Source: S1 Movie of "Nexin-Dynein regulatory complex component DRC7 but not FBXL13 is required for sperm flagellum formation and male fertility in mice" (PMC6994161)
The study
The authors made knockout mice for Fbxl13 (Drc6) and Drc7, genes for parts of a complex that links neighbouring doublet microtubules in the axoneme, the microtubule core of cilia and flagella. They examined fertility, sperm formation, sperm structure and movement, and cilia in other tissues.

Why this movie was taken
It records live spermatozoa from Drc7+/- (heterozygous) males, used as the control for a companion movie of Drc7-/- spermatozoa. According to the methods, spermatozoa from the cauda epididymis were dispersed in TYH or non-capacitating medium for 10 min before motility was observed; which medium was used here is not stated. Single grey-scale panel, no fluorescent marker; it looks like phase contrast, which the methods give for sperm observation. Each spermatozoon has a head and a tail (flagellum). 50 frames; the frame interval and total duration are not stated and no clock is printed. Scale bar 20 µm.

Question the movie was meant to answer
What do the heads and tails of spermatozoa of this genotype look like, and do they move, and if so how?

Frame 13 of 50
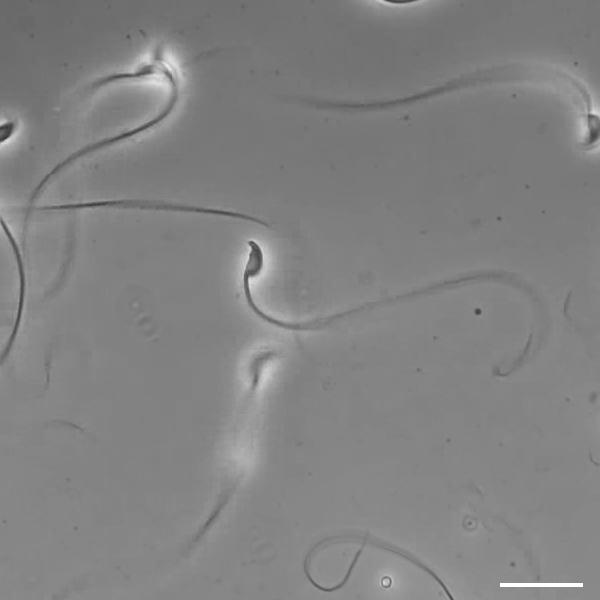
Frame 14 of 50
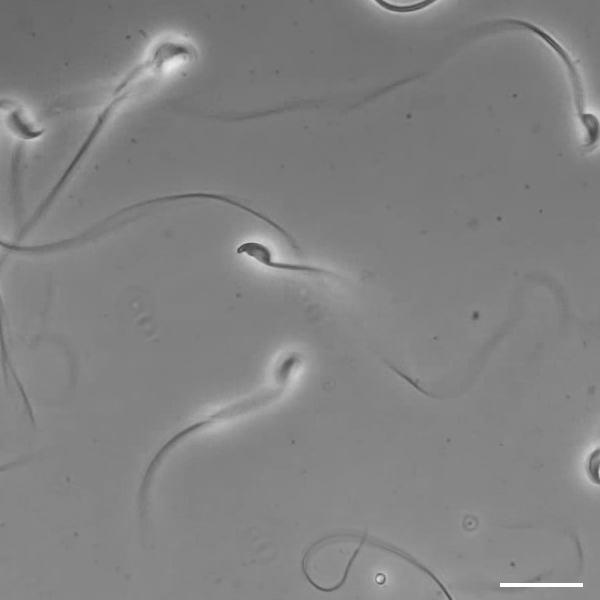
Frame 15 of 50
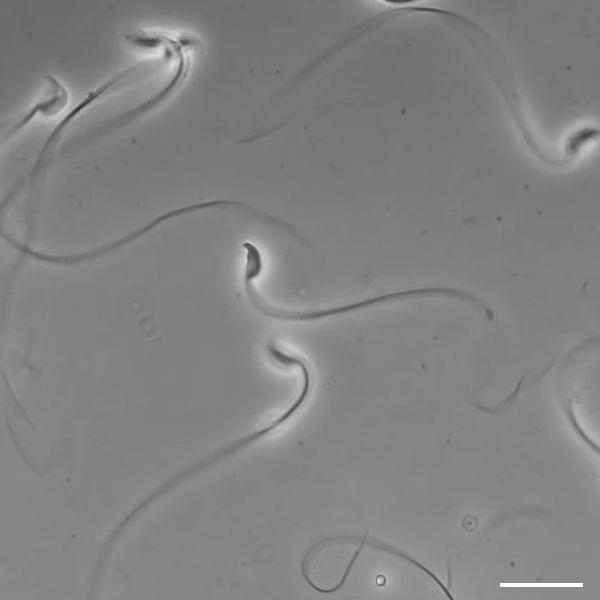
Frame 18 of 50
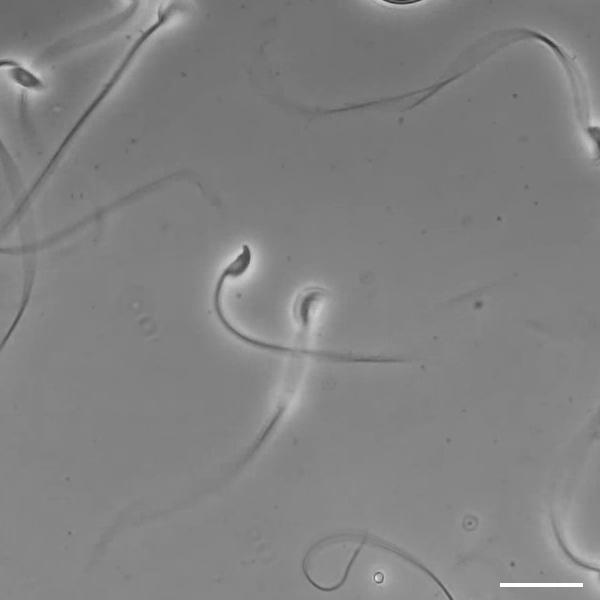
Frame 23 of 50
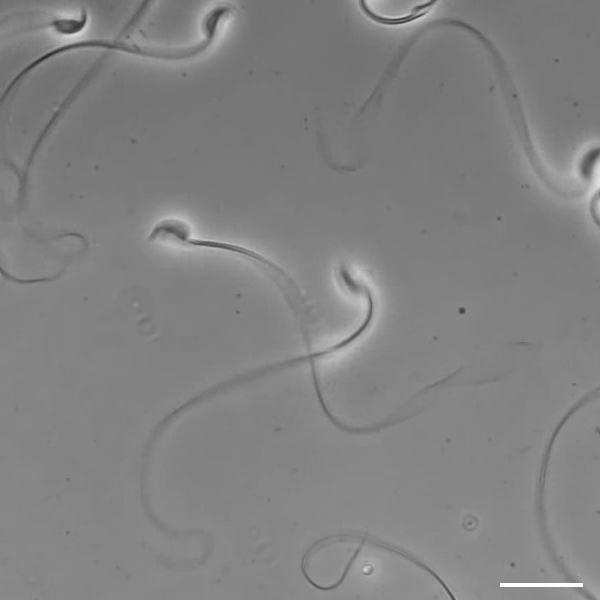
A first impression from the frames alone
A bright, hazy swelling stays about 20-24 µm behind the head in two swimmers, possibly a retained cytoplasmic droplet. My notes put the pale midpiece down to fast motion or defocus. In the right-hand swimmer, however, a bright patch sits at nearly the same distance behind the head in many beat phases (about 18-24 µm; frames 13, 18, 34, 38, 39, 41, 43, 44), even when the head and the tail beyond it are sharp. In the left-entering cell it looks like a small oval on the tail about 23 µm behind the head (frames 45, 48), with haze at a similar distance in frames 44 and 47. A feature fixed to one site on the tail fits a body better than smear does. That site is about where the mouse midpiece meets the principal piece, and where distal cytoplasmic droplets sit on epididymal sperm. The central cell, with similar bends, shows smooth midpieces (frames 29, 36), so the cells appear to differ. If these are droplets, both carriers still swim forward. Alternatively, the midpiece may arch out of focus at one preferred place, which would point to a non-planar beat.

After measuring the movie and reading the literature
Swimming mouse sperm carrying probable ordinary cytoplasmic droplets
Two of five traceable control mouse sperm carry a swelling at a fixed place on the tail's midpiece, most likely the leftover droplet of cytoplasm that most sperm from the epididymis carry.

A mouse sperm leaves the testis with a small packet of cytoplasm on its tail. In the epididymis this droplet moves from the neck towards the far end of the midpiece. Is a hazy bright patch on two control swimmers such a body, or an optical trick? The deciding tests, a droplet stain and a focus series, cannot be run on this movie. So the bulge is seen; its cytoplasmic nature is inferred.

The bulge is there in two of five cells whose tails could be traced. It lies 18.5 ± 0.9 µm behind the neck in the right-hand swimmer (14 frames) and 18.8 ± 0.8 µm in the left-entering cell (4 frames), a little closer than the first reader's 20-24 µm. In the other three cells the halo is flat or falls along the midpiece. The rise exceeds every trace from those cells in 16 of 18 carrier traces.

A bend seen out of focus should move along the tail. This feature keeps its place while local curvature changes sign. The difference also remains when only traces of similar midpiece contrast are compared: 13.2 against -0.2 grey levels. In frames 45 and 48 it is a closed oval crossed by the tail. Some measurements go the other way. Frames 15 and 28 of the right-hand swimmer show almost no rise, and frames 17 and 29 of the central cell show a weak one. Contrast is only a proxy for focus, and many frames come from one cell. Four blurred frames on the first reader's list were not measured.

The companion mutant movie cannot test this, because its sperm have short looped tails. The paper's stills help: in Fig 2E one Drc7+/- sperm has a node about 19 µm behind the neck, on the stained midpiece, and similar bodies sit on Fbxl13 sperm in S4C, described as normal. Fig 4B is too small to score. The text does not name them.

A cytoplasmic droplet is the best reading, about 90% likely, and it is ordinary. The nearest paper, PMC3796460, finds droplets at this site on most mouse cauda sperm and links them to motility. The only loose end is that all three traced cells without a visible droplet also move, although that paper calls droplet-free sperm generally immotile. Three cells, after ten minutes of dispersal that may remove droplets, cannot challenge it. Nothing here links droplets to Drc7 dosage. The observation and its main interpretation hold for these two cells, and the interest is low.

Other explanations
Probabilities are for each as the main cause. (a) Motion blur, 1%: accounts for f37, f40, f43, f47, but not the oval in f45/f48 nor the patch beside sharp midpieces in f33, f36, f39. (b) Midpiece arching out of focus or non-planar beat, 4%: mouse tails make large out-of-plane waves that travel down the tail (PMC6023239, abstract only); for it, f15 and f28 lack a clear rise and fringes show defocus; against it, the peak stays at one place through opposite curvature and after contrast matching. (c) Change in tail thickness at the midpiece end, seen out of focus, 2%: explains the fall after about 22 µm but not the rise or oval. (d) Stuck debris or a local membrane swelling, 3%: not excluded by images; the same site in two cells speaks against chance debris.

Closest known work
Nearest: PMC3796460 (opened). Mouse droplets sit most commonly at the midpiece-principal piece junction and on most cauda sperm; 30-45% of epididymal sperm lack one; droplet-free sperm are said to be generally immotile. Same: site and moving carriers. Differs: here 3 of 3 traced cells without a visible droplet also move. Nothing else is left as new. PMC10444883 (opened): the droplet moves from neck to distal midpiece; motile epididymal sperm mostly carry one. PMC4554921 (abstract only): droplet conserved in mammals, described since 1909. PMC6023239 (abstract only): out-of-plane mouse tail waves, the basis of rival b. I found no paper tying droplets to Drc7 dosage.

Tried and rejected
Motion blur and a sliding-bend focus effect as full explanations. Peak position alone is no test, since clean cells also return a 'peak' on flat or falling profiles, so I used the rise index. The first two traces of f44 missed the tail (a check gave 14.7 µm, +3.7); retraced in a check (17.4 µm, +12.8). Kept although contaminated by another cell's head: central f15 and f17. Lower-left f38 dropped because the image edge cuts its tail before 19 µm. Tangled cells at the left could not be scored. Not possible: stain, focus series, wild-type comparison.

